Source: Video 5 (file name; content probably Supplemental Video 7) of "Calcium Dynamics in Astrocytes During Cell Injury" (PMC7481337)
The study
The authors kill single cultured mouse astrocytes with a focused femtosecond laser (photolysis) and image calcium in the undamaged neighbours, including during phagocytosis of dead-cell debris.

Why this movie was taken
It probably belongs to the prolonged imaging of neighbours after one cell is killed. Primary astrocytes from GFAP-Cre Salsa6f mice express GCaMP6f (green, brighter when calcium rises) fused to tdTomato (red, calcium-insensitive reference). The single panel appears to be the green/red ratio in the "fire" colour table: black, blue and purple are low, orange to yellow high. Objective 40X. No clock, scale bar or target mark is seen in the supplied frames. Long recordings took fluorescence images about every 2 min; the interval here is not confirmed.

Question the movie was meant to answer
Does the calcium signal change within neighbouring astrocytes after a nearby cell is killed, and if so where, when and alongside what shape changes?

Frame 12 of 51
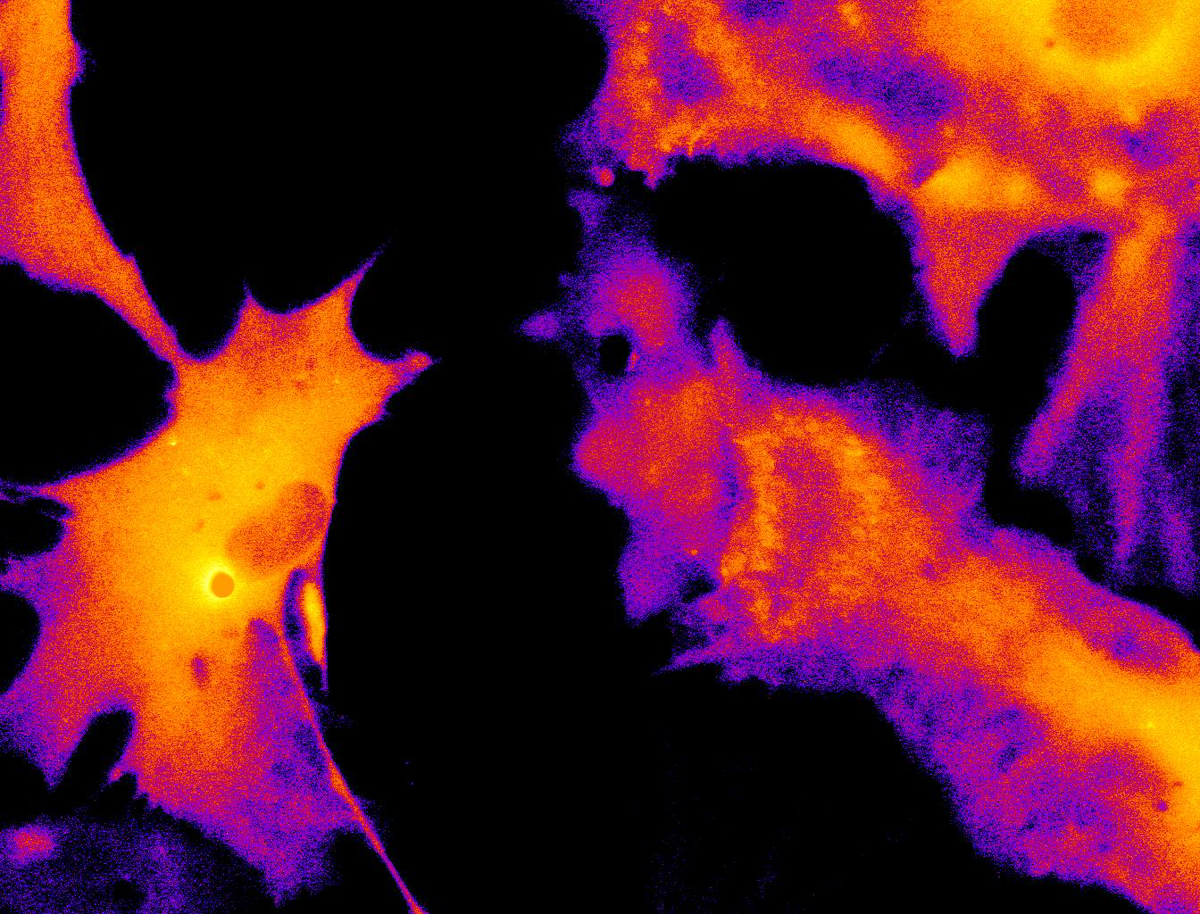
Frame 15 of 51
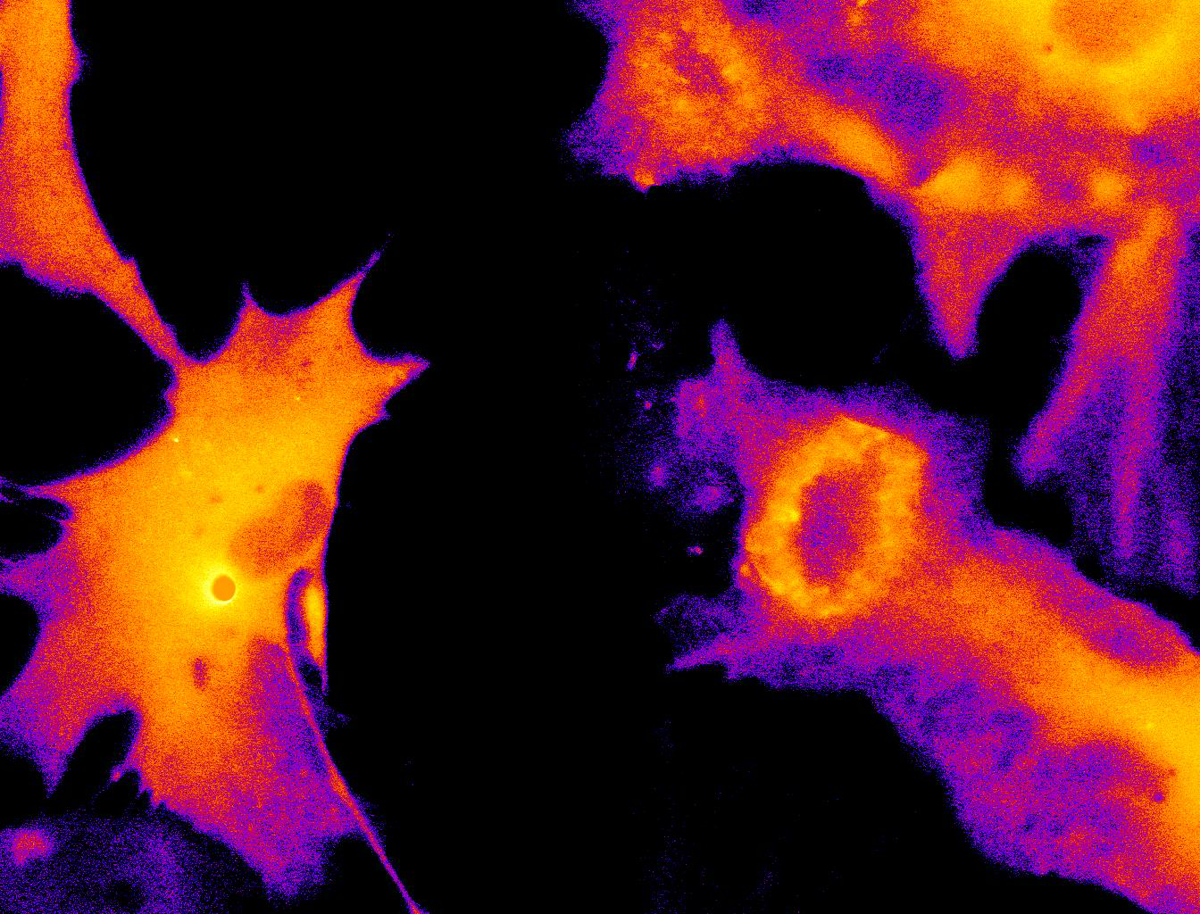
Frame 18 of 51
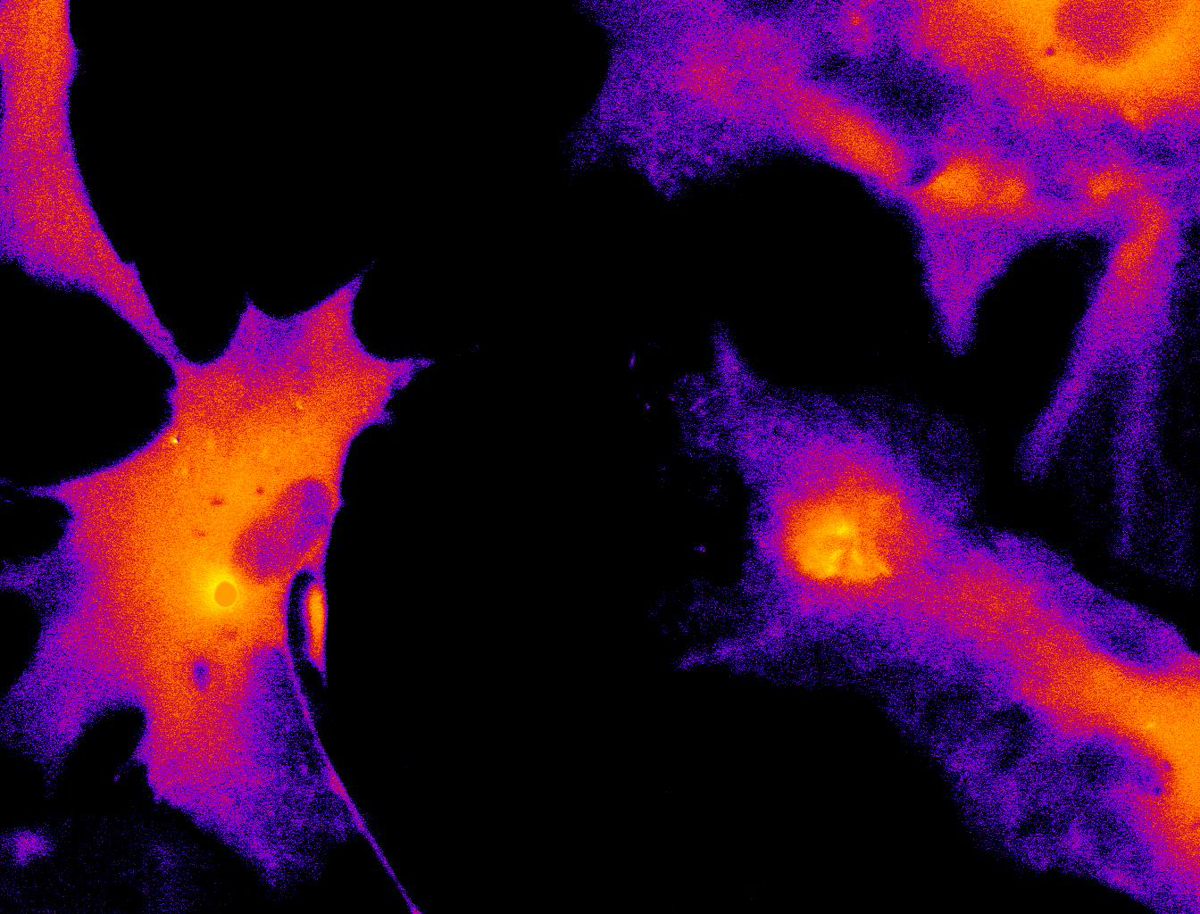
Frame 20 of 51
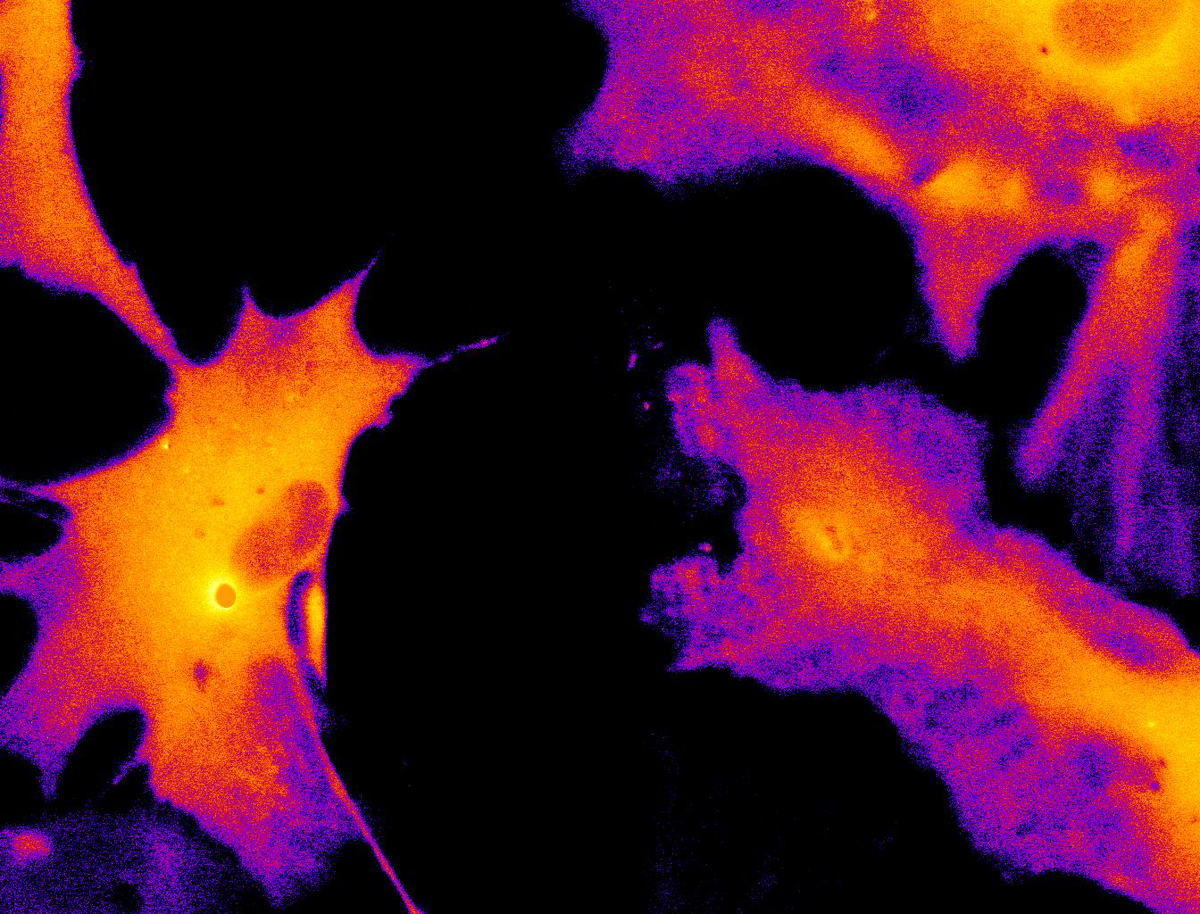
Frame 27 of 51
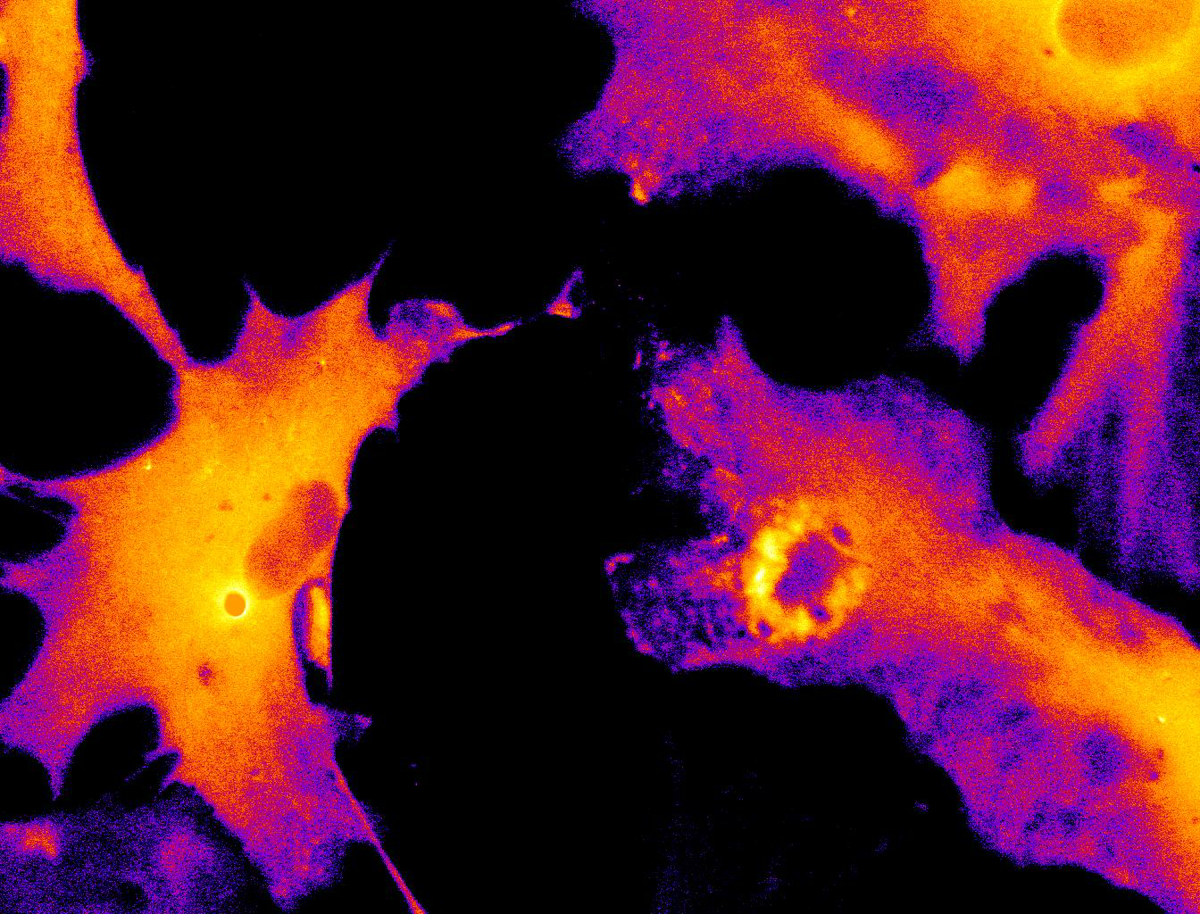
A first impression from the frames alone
Ring formation recurs at roughly regular spacing and weakens each time, like a damped excitable system. The frames show one cell making rings that start at about frames 11-12, 25 and 36, so the spacing is similar each time. Each ring is shorter-lived, and the third is much weaker and incomplete; none is seen in frames 41-51. Actin-Rac-PI3K networks are known to behave as excitable media with a refractory period. One death producing a decaying series of ruffles would be a cellular after-response rather than a single reaction. Three events in one cell cannot prove periodicity, and frame 27's sharper focus exaggerates the second ring.

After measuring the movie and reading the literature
One astrocyte ruffles three times after neighbour's death
After one astrocyte is killed, one touching neighbour makes three separate rings near its front, each covering less area; they look like ordinary repeated ring-shaped membrane ruffles, and three events at three places in one cell are too few to show a regular or damped rhythm.

What cannot be tested comes first: there is no actin reporter, no separate channels and no long unkilled control, so cause and mechanism are open. What can be counted is three rings in 1 of 3 neighbours followed here.

After the kill at frame 8, the broad astrocyte assembles a ring across its front at frames 11-12; it contracts to a dark vesicle that lasts to the end. A second ring appears at 25-30 lower down, and a third, faint and incomplete, at 36-40 in the upper lobe. Corrected for focus and bleaching with the same cell's body, maximum areas are about 22,900, 12,000 and 5,500 px. Onsets are 13 and 11 frames apart, about 26 and 22 minutes at the approximate 2-min interval.

The decline is partial. Area and summed excess fall, but ring 2 is locally as bright as ring 1 (2.34 against 2.22, leaving out dim frame 18 and sharp frame 27), and durations 2 and 3 are indistinguishable. Ring 3 is weak evidence: pre-kill frames give diffuse areas up to 4,557 px, and only its peak, in frames 37-39, separates it; in the band-pass measure it barely rises.

The damped excitable reading is not supported. The rings lie at different places. Interval agreement this close arises in 13% of random triples, 17-22% with a dead time. The upper cell rings once. In Video 4 at least two neighbours close cups without a later ring series. By eye, ruffle-like activity precedes the kill in the left cell and in Video 4. On the other side, the left cell's two small events are also about 12 frames apart, and the broad cell's rings appear only after the kill.

The best account is repeated circular dorsal ruffles or macropinocytic cups. Phase images support this for ring 1 only; for rings 2 and 3 it is inferred from likeness. Video 4 rings brighten with little hue change by eye, which suggests membrane thickness.

The paper shows ring 1 (Figures 11, 12) and mentions three locations, without succession, spacing or shrinkage in passages read. The nearest known work is RAB35-driven ruffles recurring about every 20 minutes in fibroblasts, then periodic fibroblast ruffles; the same group has shown ruffling after killing in astrocytes. What remains new is one cell's three-ring series. Many neighbours and unkilled controls, imaged longer, would decide.

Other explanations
Likelihoods overlap and do not sum to one.
1) Damped excitable after-response to one death: about 0.12. For: falling area and summed excess, quiet gaps, none seen in the broad cell before the kill or in frames 41-51, a similar 12-frame gap in the left cell. Against: three places, ring 2 at least as bright as ring 1, one cell, one ring only in the upper cell, ruffling before the kill in the left cell (frames 1-4) and in Video 4. Repeats in other cells and controls not testable.
2) Ring size set by local geometry: about 0.4. For: ring 1 spans the front, rings 2 and 3 sit at separate sites, and published size dependence. Not tested directly.
3) Separate debris or contacts triggering separate cups: about 0.25. Debris is unlabelled; not tested.
4) Focus, bleaching or display artefact: about 0.03 for rings 1 and 2, about 0.1 for ring 3, whose band-pass signal is near background, though it is visible over several frames.
5) Ring-shaped calcium waves, the authors' reading: about 0.1 as main cause; not testable from this single panel.

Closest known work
Nearest: PMC5902610 (opened): RAB35-induced recurrent circular dorsal ruffles in mouse fibroblasts, at one place about every 20 min, and others iterating at diverse peripheral positions; called excitable. Similar timing; cell and trigger differ.
PMC4289068 (opened): fibroblast ruffles recurring at one position, recovery down to about 1 min, mean period 6 min on disk cells, active-medium account, size depends on cell region. Here sites differ and spacing is 22-26 min.
PMC5481797 (opened, few passages; abstract): ring fronts that collapse into macropinosomes; bistable model.
PMC5927416 (opened): same laboratory; astrocytes ruffle and form vesicles after a neighbour is killed; no ring series in passages read.
PMC7481337 (source, opened).
PMC6705860 (abstract only): actin waves in microglia.
Left as new: three successive rings of falling area in one astrocyte beside a killed cell.

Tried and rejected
Temporal-median excess map: shows all three rings but contaminated by slow decline (1,000-2,500 px in the ring box before the kill, as large as ring 3's about 2,300), so replaced by same-cell gain and interpolated baselines. Band-pass percentile: clear for rings 1 and 2, marginal for ring 3. Texture measure: does not isolate the left cell's visible events and follows focus changes, so neither its peaks nor its lack of them is used. Upper-cell ratio inflated by dark background; not used. Video 7 as delivered (250x250, clock, rainbow colours) does not match its legend, so supplement numbering looks shifted.

